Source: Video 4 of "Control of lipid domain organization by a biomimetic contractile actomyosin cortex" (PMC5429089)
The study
The authors rebuild a minimal actin cortex without cells. Biotinylated actin filaments (rabbit skeletal muscle actin) are coupled through neutravidin to a biotinylated lipid in a mica-supported lipid bilayer that separates into liquid-ordered (Lo) and liquid-disordered (Ld) phases. They ask how actin binding and myosin activity relate to the lateral organization of the membrane.

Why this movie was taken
It is one of several close-up views of a 1:2:1 DOPC:DPPC:cholesterol bilayer with actin, to which myosin filaments and ATP are added. Left panel: DiD, which labels the Ld phase (bright = Ld). Middle: actin filaments labelled with Alexa-488-phalloidin. Right: merge, DiD red and actin green. TIRF microscopy, 200 images 5 s apart, about 16.6 min in total; the file holds most images twice. Scale bar 5 µm. No clock is printed, and the delay between adding myosin and the first frame is not stated.

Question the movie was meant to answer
In the presence of myosin filaments and ATP, what do the actin filaments and the Ld domains each do over time, and is there any relation between the two?

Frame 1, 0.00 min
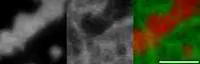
This is a cell-free actin cortex: stabilised actin filaments lie on a fluid bilayer, held by neutravidin bridges to a biotinylated lipid. Cholesterol and the saturated lipid DPPC pack into the Lo phase, while unsaturated DOPC enriches the Ld phase reported by DiD. Line tension at the phase boundary favours short, smooth edges, and the tethered filaments can oppose it by holding lipids in place. Myosin filaments, unlabelled here, carry many motor heads that use ATP to slide actin, and they can compact or break filaments. The test is whether that force, passed through the tethers, also moves or reshapes the lipid domains.

At the start the membrane is already phase separated, and actin favours Lo. Filaments form a dense mesh over the Lo areas and are sparse over much of the broad Ld band, with a brighter bundle following part of its lower edge. Actin is also thinner over the small round Ld domain. The match suggests that the tethers partition into Lo. It is not absolute, since some actin crosses the Ld band. The band's long, uneven outline probably reflects pinning by actin, whereas the small domain is round, as line tension favours. One frame cannot show whether myosin is pulling yet.

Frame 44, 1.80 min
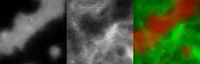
The actin network has begun to contract, and it starts abruptly. For about a minute and a half the mesh holds its pattern, then within roughly 17 s filaments gather into a dense, bright bundle on the Lo side of the lower Ld edge. Fine strands fan out from the bundle, and a second dense patch appears beyond the small round Ld domain. Myosin filaments are probably sliding and bundling actin after tension built up to a threshold, perhaps when some crosslinks or tethers gave way. The surrounding mesh did not thin to match, so some actin was probably drawn in from outside this view; actin pulled closer to the membrane would also look brighter in TIRF.

The Ld band keeps its outline, and the small domain remains round and nearly in place. So far actin moves without visibly dragging the lipids: either the tethers slip through the fluid bilayer, or the membrane response lags.

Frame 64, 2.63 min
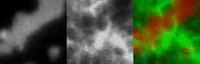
Contraction now draws in the surrounding network and starts to pull the gathered mass apart. Over the first 25 s the edge bundle thickens and joins the patch beyond the small Ld domain in one arch; from about 2.5 min a shallow cleft divides this into two lobes that still share bright actin. Myosin probably pulls filaments toward competing centres, so the link between them is being stretched; fragmentation by myosin is known from other minimal cortices (PMC3545444), but single filaments are not resolved here. In the last 15 s the actin mesh left on the near Lo side loses about a quarter of its signal while the mesh on the far Lo side holds, so filaments are really being collected and not just bleached.

From the arch's peak, a strand extends across the Ld band toward actin on the far Lo side, where a new bundle grows over the last 15 s or so. Actin is therefore becoming less faithful to Lo, perhaps because tension spans the Ld region between anchored masses.

The membrane responds far less. The band keeps its main outline and width, with only slight changes along its lower edge. The small domain has barely moved but looks fainter; that dimming is hard to attribute to actin.

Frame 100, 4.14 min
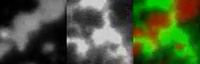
The membrane is beginning to follow the actin, which supports the idea of a lagging response over tethers that slip freely. The strand across the Ld band broadens and, by about 3.5 min, links the growing bundle on the far Lo side to the near masses. The cleft between those masses deepens until about 3.2 min and then closes, so their split was partial and temporary. Myosin is probably drawing actin together across the band.

The first clear lipid change is beside the band's pointed lower lobe. There a second actin mass condenses over Ld from about 2.5 min, and DiD beneath it falls by about a quarter as a Lo notch opens. Where the strand crosses, the band's lower edge only starts to move inward: its width shrinks from about 2.15 to 2.0 µm, and DiD stays continuous. Tethers dragged with the filaments probably concentrate lipids that favour Lo, displacing Ld; the reverse, actin following lipid rearrangement, is less likely at the strand because actin crossed first.

The small Ld domain shrinks and moves about 0.9 µm toward the fused mass, staying within a gap in the actin. Matching is still poor, however: by the end about a fifth of the fused mass, and most of the second mass, lies over membrane that still carries strong DiD signal. Actin has moved onto Ld faster than the lipids have rearranged.

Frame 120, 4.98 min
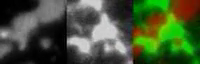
Contraction is now slower and steadier, compacting the actin already gathered and drawing it toward the Ld neck. The fused near mass loses its two-lobed outline over the first 25 s or so, then tapers into a wedge as the strand's base broadens and its narrow upper part shortens. Its link to the far mass becomes thin and may be giving way. Myosin is probably reeling the strand into the near mass; saturated actin signal hides any rise in density inside it.

The Ld band keeps yielding: its neck narrows where the wedge presses in, yet DiD remains continuous and still overlaps the wedge's tip. Actin therefore still leads, with lipids probably dragged behind through tethers. The pointed lower lobe also slims as the neighbouring actin mass spreads against it.

The small Ld domain moves with the contracting near mass, staying in the actin gap while a compact patch condenses beside it. It is probably carried by the surrounding tethered Lo membrane, since random diffusion would not readily keep it in that gap.

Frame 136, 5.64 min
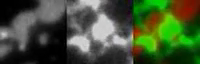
Contraction is now rounding up the near actin mass while its connections rearrange. Over about 40 s the wedge's broad base draws in, leaving a compact globule still pointed toward the Ld neck, which probably means myosin is pulling filaments inward from all sides. A thin link to the far mass persists at nearly the same signal as at the start of this interval, so the two masses are still coupled across the Ld band.

The compact patch beside the small Ld domain fades between about 5.3 and 5.4 min as the globule's underside bulges toward it; it was probably absorbed or dispersed. The neighbouring outer patch first shortens and rounds, then in the last several seconds stretches away from the globule, suggesting a competing pull from actin outside this view.

Under the globule, DiD where the band used to be has dropped to a little over half of the intact Ld signal, so a Lo bay is starting to replace Ld there. The small Ld domain, still in the actin gap, shifts toward the globule and lengthens. A free domain should relax to a circle, so the surrounding tethered Lo membrane is probably squeezing or dragging it. At the globule's tip the Ld neck thins slightly further, to about 1.75 µm, but DiD does not show a clear break.

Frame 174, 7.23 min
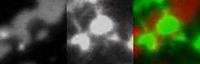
The near actin mass is maturing from a tapered wedge into a compact aster-like globule, and the Ld edge is being remodelled around it. Most of its tip is drawn in by about 6.2 min, then it rounds more slowly as it shifts toward the band, probably because myosin pulls inward from all sides. The Lo bay beneath it becomes rounder and deeper, as expected if tethers collect Lo lipids under the globule. The match is still incomplete: nearly half of the globule overlies DiD-bright membrane, and even inside the bay about 40% of the Ld signal remains, against about 5% in open Lo. Some Ld is therefore probably trapped or mixed in at a scale too fine to resolve. The Ld neck survives but keeps thinning, from about 1.75 to 1.5 µm.

Tension still acts between masses. The outer patch stretches, then parts between about 7.0 and 7.2 min, leaving a small remnant while most of the actin recoils or is pulled away. The strand to the far mass weakens near 7.0 min and is clear again at the end, while the far mass itself shrinks toward the edge of the view. The near Lo is now losing much of its remaining loose mesh, while the far Lo keeps its own.

The small Ld domain tilts and creeps toward the globule, still in the actin gap. The pointed lobe also thins above a DiD-bright tip beside the other compacting mass.

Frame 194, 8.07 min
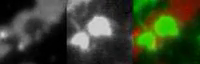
The near globule is taking in its neighbours, and Ld is drawn out around the Lo bay beneath it. The small actin remnant left by the earlier rupture moves up to the globule, touches it at about 7.5 min and is a mere corner of it by 8.07 min. With its outward link broken, the remnant was probably free for myosin to pull in. The strand to the far mass then thins and is largely gone by about 7.9 min, as that mass withdraws almost out of view. The globule's peak flattens and it shifts slightly toward the other compacting mass, consistent with losing an opposing pull; which end of the strand let go is not resolved.

In the membrane, the small Ld domain stretches into a faint strip along the bay's open side and is lost as a separate domain near 7.5 min. The strip nearly bridges the bay's mouth, but from about 7.8 min it already looks beaded, with faint gaps, so the bay is only partly enclosed. The Ld neck over the globule thins to about 1.3 µm without breaking. Tethers probably hold Lo lipids under the globule, although its outline still covers much of the neck. Line tension favours fusing the Ld pieces once they are brought together, and equally favours breaking a thin strip into drops.

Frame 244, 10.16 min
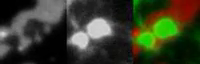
Contraction has slowed to local compaction, and the actin is settling into two separate, rounded masses. The globule's underside fills out as the absorbed remnant merges further, leaving one blunt corner. The neighbouring mass gradually loses its notch and is nearly round by 10.16 min. They stay closely apposed without fusing, which suggests that myosin now pulls mainly within each mass, with few filaments bridging them. A strand still runs from the smaller mass across the Ld band, but it looks patchier at the end. Loose mesh on the far Lo side, which had held until now, drops to about half as its filaments are presumably drawn to clusters outside this view; the faint actin over Ld falls too. Near Lo had been stripped earlier under the same illumination, so bleaching alone cannot explain this. The stripped Lo stays DiD-poor, so the phase itself does not need the mesh.

The membrane keeps adjusting beneath the masses. DiD in the bay and in the notch under the smaller mass falls by roughly a quarter, and the part of the globule lying over bright Ld shrinks from about half to a third, so actin and Lo are matching better. The beaded strip on the bay's open side settles into small, rounded pieces with lasting dark gaps from about 9.3 min; line tension probably rounds the fragments. The Ld bridge along the band persists, while the pointed lobe's tip becomes broader and less bright.

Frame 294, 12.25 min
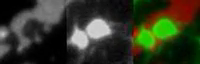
The smaller actin mass takes in the strand that crossed the Ld band, so contraction is still active and my "settling" was premature for this mass. The strand first sharpens and reaches the mass at 10.50 min. By 10.87 min most of its span over Ld is gone, and a bright horn stands on the mass instead. A far attachment probably slipped or broke, letting myosin reel the filaments in. The horn then shortens slowly into a blunt peak by about 11.5 min. A faint wisp beyond it at the end suggests that a weak outward link remains or has re-formed.

The larger globule barely changes apart from a slightly sharper outer corner, with faint fibres leading outward from it, and the two masses still do not fuse.

The membrane is nearly static: the Ld bridge, the Lo bay and its small Ld fragments persist, while the pointed lobe slims slightly. The bridge's survival without the strand shows that this actin span was not needed to hold it. Tethers under the compact masses probably maintain the remodelled edge.

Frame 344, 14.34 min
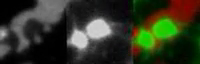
The system is now close to arrest: both actin masses keep their places and still do not fuse. The one consistent actin change is slow. The smaller mass draws in the rest of its peak, which is blunter by about 13.6 min and changes little after that. A faint wisp still extends beyond it, and faint fibres still lead out from the larger globule's corner, so weak outward links probably remain. Myosin may have run short of loose filaments, stalled in dense actin or used up ATP; the movie cannot separate these, and saturated actin signal would hide movement inside the masses.

The Ld bridge, the Lo bay and the small Ld fragments all persist, with only slight, fluctuating changes at the fragments and the lobe's tip. The membrane therefore keeps its new layout once actin stops moving. Tethers under the compact masses probably hold Lo in place, although slow relaxation by line tension could also look this still over two minutes.

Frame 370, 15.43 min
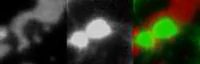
Contraction is not over: the smaller mass reshapes, so my "close to arrest" was premature for it. Its remaining peak is drawn in by about 14.7 min and the outward wisp fades, leaving a rounder body that tapers toward the gap between the two neighbouring Ld domains. Myosin probably reeled in the last filaments on the peak side, while a weak attachment persists along that Lo gap.

The larger globule keeps its size and place until 15.35 min. In the single image at 15.43 min the narrow space between the masses seems to close. It had been steady until then, and in this one image both masses swell by about 5% in area at once, as clusters elsewhere on the same membrane also swell. A slight loss of focus explains this better than filaments bridging the gap, so no contact can be claimed.

The Ld lobe between the masses thins slightly and is uneven toward its tip, but DiD does not show a clear break. The Lo bay, its fragments and the Ld bridge persist, so the late tidying of the smaller mass left the membrane layout essentially as it was.

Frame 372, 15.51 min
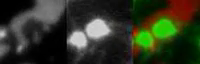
The actin and membrane layout has probably not changed in these 5 s. The two masses look clearly separate, with a narrow, dim gap between them, but the whole image sharpens in this single step: both masses look about 15% smaller in area at once, and clusters elsewhere on the same membrane shrink with them. The gap is therefore better resolved rather than newly opened, and the apparent closure just before was blur. Nothing here requires filaments to have bridged the masses or to have broken. Two bodies of actin this close that stay apart suggest that myosin pulls mainly within each one.

The larger globule looks more angular, with a pointed outer corner and faint fibres leading from it. A weak outward pull could keep such a corner, but its appearance now owes much to the sharper image.

The Ld lobe between the masses still shows no clear break. Its tip looks brighter and more compact, and the fragments on the bay's open side fainter; both changes arrive in the same step and cannot be read as lipid movement. The Ld bridge and Lo bay persist.

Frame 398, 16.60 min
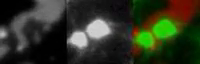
The actin and membrane have nearly stopped changing together in the last minute. The masses stay apart by the same narrow gap, so each remains a separate contractile body. The smaller mass only flattens slightly on the side facing the band, and the larger globule's outer corner is slightly blunter, with faint fibres still leading from it. Myosin may still be working slowly inside them, but saturated actin signal would hide that.

DiD shows the Ld bridge and Lo bay holding. The lobe's bright tip dims somewhat and blends into the rest of the lobe, which remains continuous between the two masses.

By the end, both masses cover DiD-poor membrane where the Ld band used to be, the larger filling the bay. The bay still carries about 30% of the Ld signal, so it is probably not pure Lo. Over the movie, actin crossed the band about a minute before the Ld edge moved there, and the membrane was still while the actin was still in the first 1.5 min. Both fit contraction dragging Lo lipids through the tethers. This view alone lacks a myosin-free comparison, so the causal link remains an inference.

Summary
In this cell-free cortex, myosin filaments use ATP to slide actin, and neutravidin tethers pass some of that force to lipids. At first a loose actin mesh covered Lo and was sparse over much of the Ld band. After about 1.5 min it abruptly gathered into a bundle beside the Ld edge. By 2.6 min the gathered actin had partly cleft and sent a strand across Ld, and the near Lo began to lose its mesh. By 4.1 min the lobes had rejoined, a Lo notch was opening under a second mass, and the Ld band had only begun to narrow. The larger mass then rounded into a globule, losing or absorbing outer links by about 8 min, while a Lo bay formed beneath it and the Ld neck thinned from about 2.0 to 1.3 µm. The smaller mass reeled in its strand at 10.5–10.9 min. Afterwards changes were slow: the masses remained distinct, and the new Ld outline largely held to 16.6 min. An apparent contact at 15.4 min was a loss of focus.

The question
Actin contracts from a mesh into two compact masses, while the Ld band is narrowed, indented and partly divided. The small round domain is carried about 2.7 µm toward the larger mass and lost as a distinct domain near 7.5 min. The two are related: DiD-poor membrane comes to lie under the masses where Ld used to be. At the neck, actin doubled over Ld by about 2.1 min, the band narrowed only from about 3.4 min, and most narrowing came between 4 and 8 min. Before contraction the Ld outline was steady. Matching is imperfect: near 8 min half of the globule still overlay Ld, and the bay keeps about 30% of the Ld signal at the end. The movie answers the descriptive question clearly (0.00, 4.14, 8.07 and 16.60 min) but the causal one only partly. Myosin and the tethers are unlabelled, and this view has no control without myosin or ATP. Dragging of Lo lipids by tethered actin remains the best inference.

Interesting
1. The two masses sit closely apposed for over 8 min without fusing, with an Ld lobe between them. Ld, poor in tethers, might act as a barrier, or the masses may simply lack bridging filaments. Confidence in the separation is high, in the barrier low. Compare masses on single-phase membranes, with labelled myosin.

2. The Ld layout persists after the crossing strand is withdrawn, and Lo stripped of its mesh stays Lo. Compact actin may store the pattern by pinning Lo, or relaxation may be slow. Confidence in persistence is good, in pinning moderate. Sever the actin late and see whether the edges relax; FRAP of labelled tether lipid would test its mobility.

3. DiD becomes locally bright, about 1.2–1.4 times intact Ld at the lobe's tip (mainly 5.8–8.7 min) and up to about 1.8 times in a detached Ld piece. This could be Ld membrane buckling or budding under compression, an attached vesicle or uneven dye. The tip brightens again when focus improves at 15.5 min, so focus matters too. Confidence is low. Use atomic force microscopy, a second Ld dye and FRAP.

